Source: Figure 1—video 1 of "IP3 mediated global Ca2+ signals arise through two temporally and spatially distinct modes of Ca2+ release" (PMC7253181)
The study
The authors image cytosolic calcium in cultured human HEK293 cells and use fluctuation analysis to study how calcium is released from internal stores through IP3 receptors.

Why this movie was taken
It illustrates and tests the image-processing method. Cells carry the calcium indicator Cal520 (brighter when calcium rises), in calcium-free solution, imaged by TIRF near the plasma membrane. Top row: wild-type cell; a UV flash (arrow on the trace, about 10 s) releases i-IP3, a stable IP3 analogue. Bottom row: cell lacking all IP3 receptors (3KO); the ionophore ionomycin is added to the bath at a distance (bar from about 10 s). Left: blurred, black-level-subtracted fluorescence, cyan outline. Middle: standard deviation (SD) image, showing rapid fluctuations over a running 160 ms window, corrected for shot noise, yellow outline. Outlines mark the cell footprint. Right: fluorescence (cyan) and SD (yellow) traces, drawn in step with the images on a 0-30 s axis. Acquired at about 125 frames/s; playback is slowed for part of the movie. Scale bar 10 µm.

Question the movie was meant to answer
How do fluorescence and the SD signal behave over time and space under each stimulus?

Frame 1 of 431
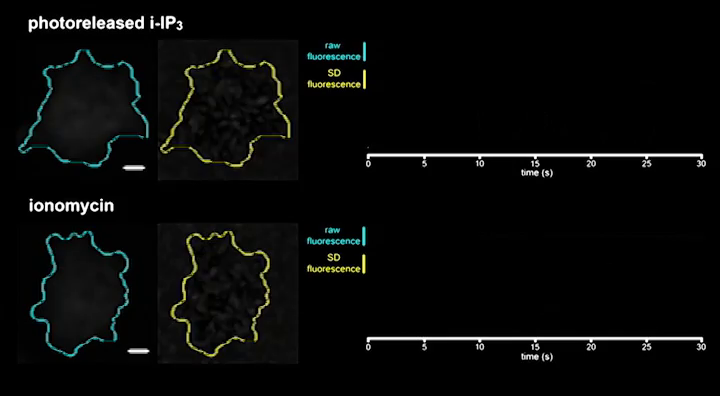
Both HEK293 cells are at rest, with cytosolic calcium held low while the endoplasmic reticulum (ER) stores it at far higher concentration. From other work, SERCA pumps fill this store and IP3 receptors, channels in the ER membrane, empty it when IP3 and calcium bind. Because released calcium excites neighbouring receptors, clustered channels open together as brief local puffs, which can recruit one another into a cell-wide rise.

The wild-type cell will receive i-IP3, which resists breakdown and should keep its receptors stimulated. The 3KO cell has no IP3 receptors, so ionomycin will carry calcium across its membranes without those channels gating. With no calcium outside, any rise in either cell must come mainly from internal stores. The comparison asks whether flickering release can be told apart from smooth leak: Cal520 fluorescence follows the calcium level, whereas SD follows its rapid fluctuations.

At this moment, before either stimulus, Cal520 is only faintly bright across both footprints, as expected for low resting calcium. The SD images hold weak, diffuse mottling in both cells, with no discrete hotspot. Since the cell without receptors shows it too, this is probably residual noise rather than puffs. The traces have barely begun, so this sets the baseline.

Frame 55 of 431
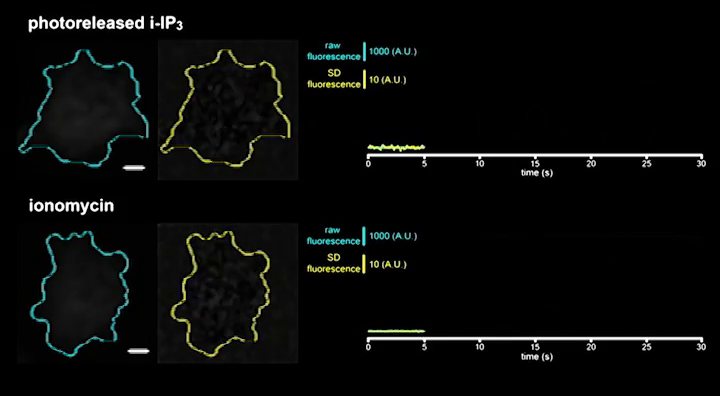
Both cells stay at rest through the first 5 s: neither calcium level nor rapid fluctuations climb, so store release must be closely balanced by SERCA uptake and other removal. Cal520 stays equally dim across each footprint, and both traces run level just above the axis. In the wild-type cell, which still has its IP3 receptors, this quiet suggests that resting IP3 is too low to open clusters often enough to register.

The faint SD mottling reshuffles from moment to moment, and no spot flares repeatedly at one place, as a puff site would. Because the 3KO cell does the same, this strengthens the earlier reading of residual noise. The wild-type traces waver slightly more than the nearly flat 3KO traces, but without any matching local flash in the SD image; this is more likely measurement noise than receptor gating, though very small release events cannot be excluded.

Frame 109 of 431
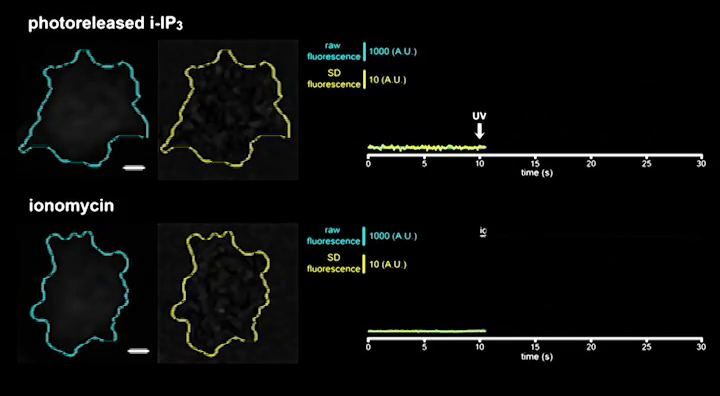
Both stimuli have now begun, and about half a second later only the 3KO cell has begun to answer, very slightly. Its Cal520 fluorescence has crept up a few percent above rest, starting almost as the ionomycin bar appears, while its SD stays level. Ionomycin, although added at a distance, thus seems to reach the membranes quickly, and the first calcium probably seeps out of the stores without any channel gating.

The wild-type cell is still silent: both its traces run level past the UV arrow, Cal520 stays at its resting brightness, and no spot flares in the SD image. The flash frees i-IP3 within the cytosol, so delivery should be quick. From other work, an IP3 receptor needs IP3 on all four subunits plus activating calcium to open (PMC8302619), so at low resting calcium the first opening that could ignite a cluster is a chance event. The receptors may thus be primed but not yet triggered.

The flash also causes no immediate jump in either wild-type signal, so a later rise is unlikely to be a direct light artefact.

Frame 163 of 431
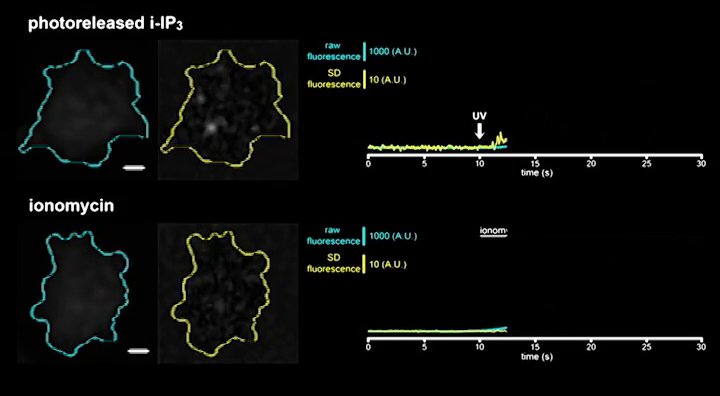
The i-IP3 has now ignited its receptors: clusters in the wild-type cell open in brief local bursts, most likely puffs. From about 11 s, discrete SD hotspots flare and fade, at first in the lower interior, then at separate sites including the left interior near 11.5 s, a cell margin and the pointed corner. A spot in the lower interior lights up again at nearly the same place about half a second later, as expected of a fixed cluster that recovers and refires, unlike the reshuffling noise mottling.

The SD trace jumps in spikes while Cal520 fluorescence only begins to edge up. Each puff probably releases little calcium, which diffusion, buffers and SERCA quickly disperse, so the cell-wide average lags behind the local flicker.

The 3KO cell's slight rise has grown into a smooth climb, probably as more ionomycin inserts and lets stored calcium leak out. Its fluorescence has already gained about three times as much as the wild-type cell's, and is climbing faster, yet SD stays flat and no hotspot appears. This early contrast suggests that the flicker reflects receptor gating rather than rising calcium itself.

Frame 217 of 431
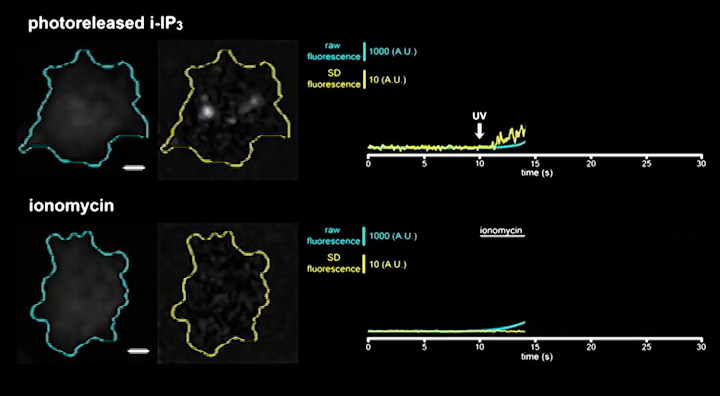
The wild-type cell's release is building up: more receptor clusters fire, often several within the same moment, and together they begin to lift calcium throughout the cytosol. One site in the left interior flares brightly, fades and lights up again near the same place, and the pointed corner of the cell fires twice about a second apart. These separate rhythms suggest fixed clusters that open, close and recover independently, rather than one spreading wave. The SD trace climbs in spikes and no longer falls back to rest between them, as overlapping puffs would produce.

Cal520 fluorescence now curves upward, so release is outpacing removal. The accumulating calcium probably sensitises receptors already holding i-IP3, making further openings likelier, although continued i-IP3 binding could contribute.

The 3KO cell's fluorescence has risen at least as far, yet its SD stays flat and without hotspots. That strengthens the view that calcium level alone does not generate the flicker.

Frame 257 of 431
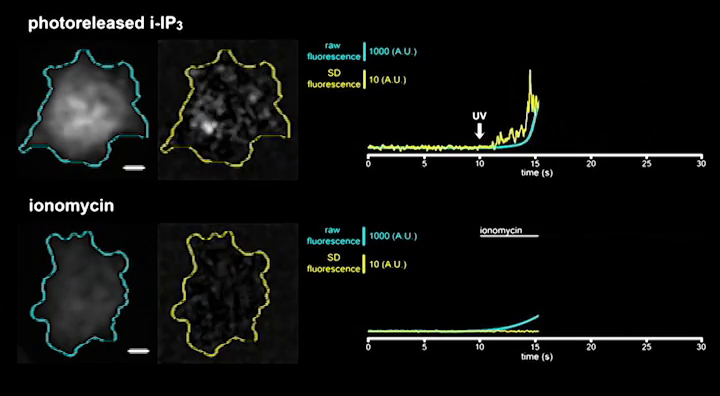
The wild-type cell has tipped from scattered puffs into a cell-wide calcium rise. Several neighbouring clusters in the left interior fire almost together, driving SD to a sharp peak near 14.5 s. Cal520 brightens first in that same region, then across most of the footprint within about a second. This order fits calcium-induced recruitment: overlapping puffs probably raise local calcium enough to ignite nearby receptors already holding i-IP3, with diffusion carrying the rise outward.

SD then drops to roughly half its peak, although fluorescence is still climbing steeply. Hotspots still flare in the lower left interior, but much of the activity is now a finer, dispersed mottling. Calcium thus keeps entering the cytosol as synchronous puffs subside, perhaps through more scattered, less coordinated openings; calcium inhibition of clusters or a falling store could also contribute.

The 3KO cell's leak continues smoothly, more slowly than the wild-type rise, with SD still flat.

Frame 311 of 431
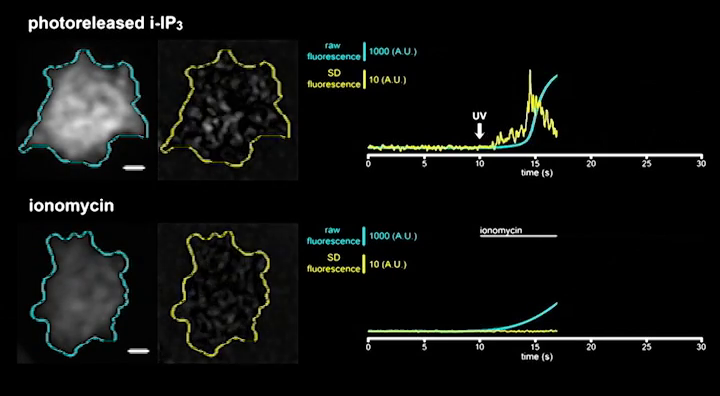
The wild-type cell's puffs are dying away while its cytosol keeps filling with calcium. Clusters in the left interior still flare, two of them close together near 16 s, and a site at the opposite margin also lights up several times, but these hotspots then weaken into scattered mottling, and SD falls jaggedly to about a fifth of its peak. Cal520's rise above rest meanwhile grows by roughly another 70–80% across the footprint, though its climb is now slowing.

Release therefore still outpaces removal, probably through smaller or less synchronised openings, with calcium diffusing from deeper cytosol as another possible source. The puffs may be failing because the ER is emptying, leaving each opening less calcium to pass, or because high cytosolic calcium inhibits the receptors, as known from other work (PMC10613215); the movie cannot separate these. Partial Cal520 saturation could also compress both signals.

The 3KO cell's leak gradually steepens. Its fluorescence now exceeds the wild-type level at the SD peak, yet its SD remains flat, further separating flicker from calcium level.

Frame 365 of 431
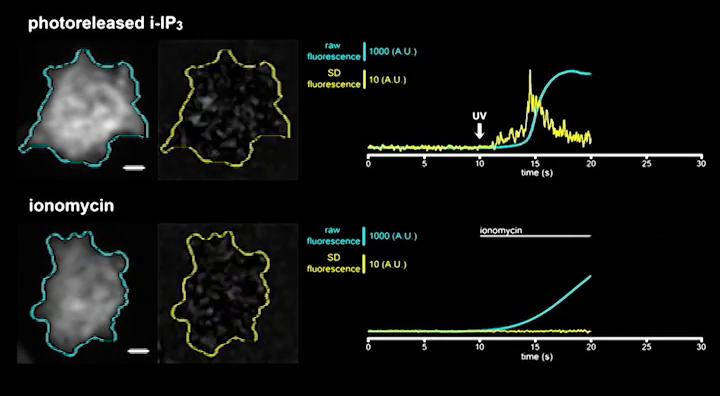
The wild-type cell's calcium rise has crested: Cal520 fluorescence peaks just after 18 s and begins a slight decline, so removal now matches or slightly exceeds release. SERCA and plasma-membrane pumps probably both contribute, though bleaching could mimic so small a fall. One cluster in the left interior still flares sharply near 17.5 s, producing a brief SD spike about a third of the main peak. The same spot flares again, more weakly, near 18.4 and 19.4 s, too small to stand out in the cell-wide trace. The store near it is therefore not fully empty, nor is every cluster inhibited or hidden by dye saturation. Elsewhere mostly faint, scattered mottling remains, with SD low but still above rest. Because i-IP3 resists breakdown, loss of agonist is an unlikely reason for the fading.

The 3KO cell's leak now climbs almost linearly, reaching roughly 70% of the wild-type maximum. At a similar fluorescence level the wild-type cell was still flickering strongly, yet this SD stays flat; neither brightness nor a sustained rise is enough to produce the signal.

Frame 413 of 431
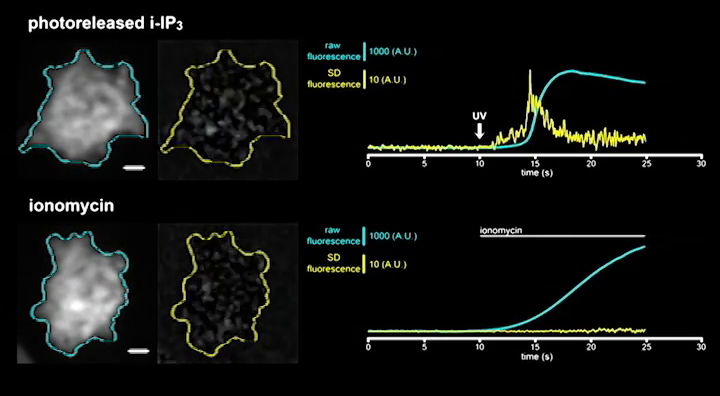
The wild-type cell is clearing calcium slowly while some of its receptor clusters keep firing. Cal520 fluorescence has fallen about 15% from its crest, steadily and across the footprint. Removal probably now exceeds release, with bleaching a possible contributor. SD stops falling and hovers at roughly a tenth of its peak, still above rest. Weak hotspots return again and again in the left interior, chiefly at two places: the lower one near 20.3, 22.4 and 24 s, the one nearer the margin near 21.1 and 24.5 s. Both had fired earlier, so these are more likely fixed clusters refiring than noise, passing little calcium from a depleted store or being largely inhibited.

The 3KO cell's calcium keeps rising, and near 23 s its fluorescence passes the wild-type maximum. The climb is slowing, as expected if the store runs down or pumps catch up, though dye saturation could also bend it. Its SD mottling brightens a little as the cell does, but the brightest grains keep changing place and the trace merely wavers slightly, as residual noise would. Brightness alone therefore cannot well explain the wild-type's lingering flicker at fixed sites.

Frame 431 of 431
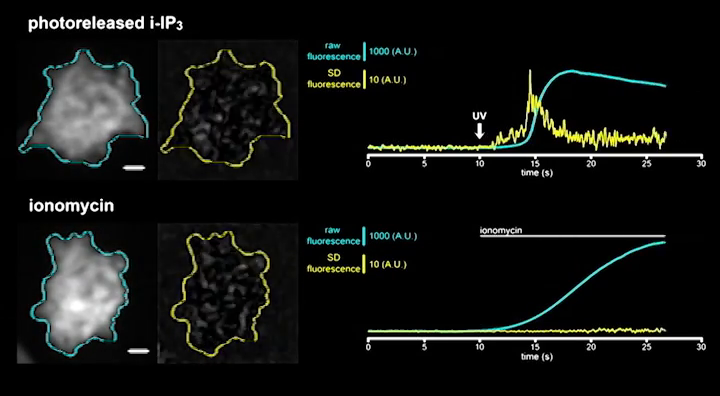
The wild-type cell keeps clearing calcium while receptor clusters probably still open now and then. Cal520 fluorescence is now nearly 20% below its crest. Near 25.7 s the left interior flares again around its earlier firing sites, with a small SD bump, and more weakly near 26.3 s. Any remaining release seems too weak to reverse the decline, fitting a depleted store or largely inhibited receptors.

The 3KO cell's calcium signal is levelling off about 15% above the wild-type maximum. Its leak may now be nearly balanced by removal as the store empties, or Cal520 may be saturating. One faint SD grain brightens briefly around 26.4 s, but it does not recur in place and barely registers in the flat trace; without IP3 receptors, this is more likely residual noise than puffs.

Across the recording, SD was greatest during the wild-type rise and faded before calcium fell, whereas a larger, smooth rise left it almost unchanged. SD therefore appears to track flickering release through IP3 receptors rather than calcium level.

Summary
IP3 receptor clusters release calcium from the ER when i-IP3 and calcium activate them, while pumps remove it. In the wild-type cell, rest lasted until the UV flash at 10 s. From about 11 s, separate SD hotspots flared and refired, most likely puffs, while Cal520 hardly rose. Clusters then fired increasingly together, SD peaked near 14.5 s, and Cal520 climbed steeply across the cell, probably because released calcium recruited neighbouring receptors. SD fell to about a fifth of its peak by 17 s while fluorescence kept rising, cresting just after 18 s. Fluorescence then declined nearly 20% by 26.7 s, while a few left-interior sites kept flaring weakly. Store depletion or receptor inhibition could explain the fading.

The 3KO cell, lacking these receptors, began a smooth rise almost as soon as ionomycin was added at 10 s, probably through store leak. It passed the wild-type maximum near 23 s and was levelling off by 26.7 s, with SD almost flat.

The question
With i-IP3, SD rises first as local, repeating hotspots (frame 163), peaks early in the global rise (frame 257) and falls to a low plateau while fluorescence crests and slowly declines (frames 365–431). With ionomycin, fluorescence rises smoothly across the footprint, but SD stays nearly flat without sustained hotspots (frames 163–431). The movie answers clearly how the signals behave in these two cells. It only partly shows that SD reports IP3 receptor gating: each condition has one cell, and genotype and stimulus change together. Neither level nor rate of rise explains the difference well. Until about 13.5 s the 3KO fluorescence was climbing at least as fast as the wild-type's, and later climbed several times faster than that, with SD flat, whereas wild-type SD was already spiking. At its steepest, however, the wild-type rise was about five times faster than the 3KO rise ever was, so the largest SD values have no rate-matched control here.

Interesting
1. The left interior of the wild-type cell fired repeatedly, led the Cal520 rise, reaching half-maximum nearly a second before the opposite side, and flared as late as 26.3 s. It may hold larger or more excitable clusters, or ER closer to the membrane. Confidence in the recurrence is high, in the cause low. Repeated weak flashes with tagged receptors and an ER marker could test this.

2. Between about 15 and 17 s the fluorescence rise grew by roughly 70–80% while SD fell from half to a fifth of its peak. Release may shift from synchronous puffs to many dispersed openings, or calcium may arrive from deeper cytosol. In another recording from this study, a cell with a partly depleted ER still gave a global rise to i-IP3 but almost no SD peak, so a falling store is a plausible cause. Confidence in the dissociation is high, in the mechanism low to moderate. ER-calcium imaging, a lower-affinity dye and volumetric imaging could separate these.

3. Wild-type SD stayed above rest after the crest, with flares returning to the same few sites, although the brighter 3KO cell stayed near baseline and its mottling kept changing place. Some clusters probably keep opening weakly as the store refills or stays partly full. Confidence is fairly high for the recurring flares, lower for the plateau's exact height, because the partly depleted cell's late SD sat slightly below rest, so the noise correction is not exact. Blocking receptors after the crest should abolish the flares; blocking SERCA would test their dependence on refilling.

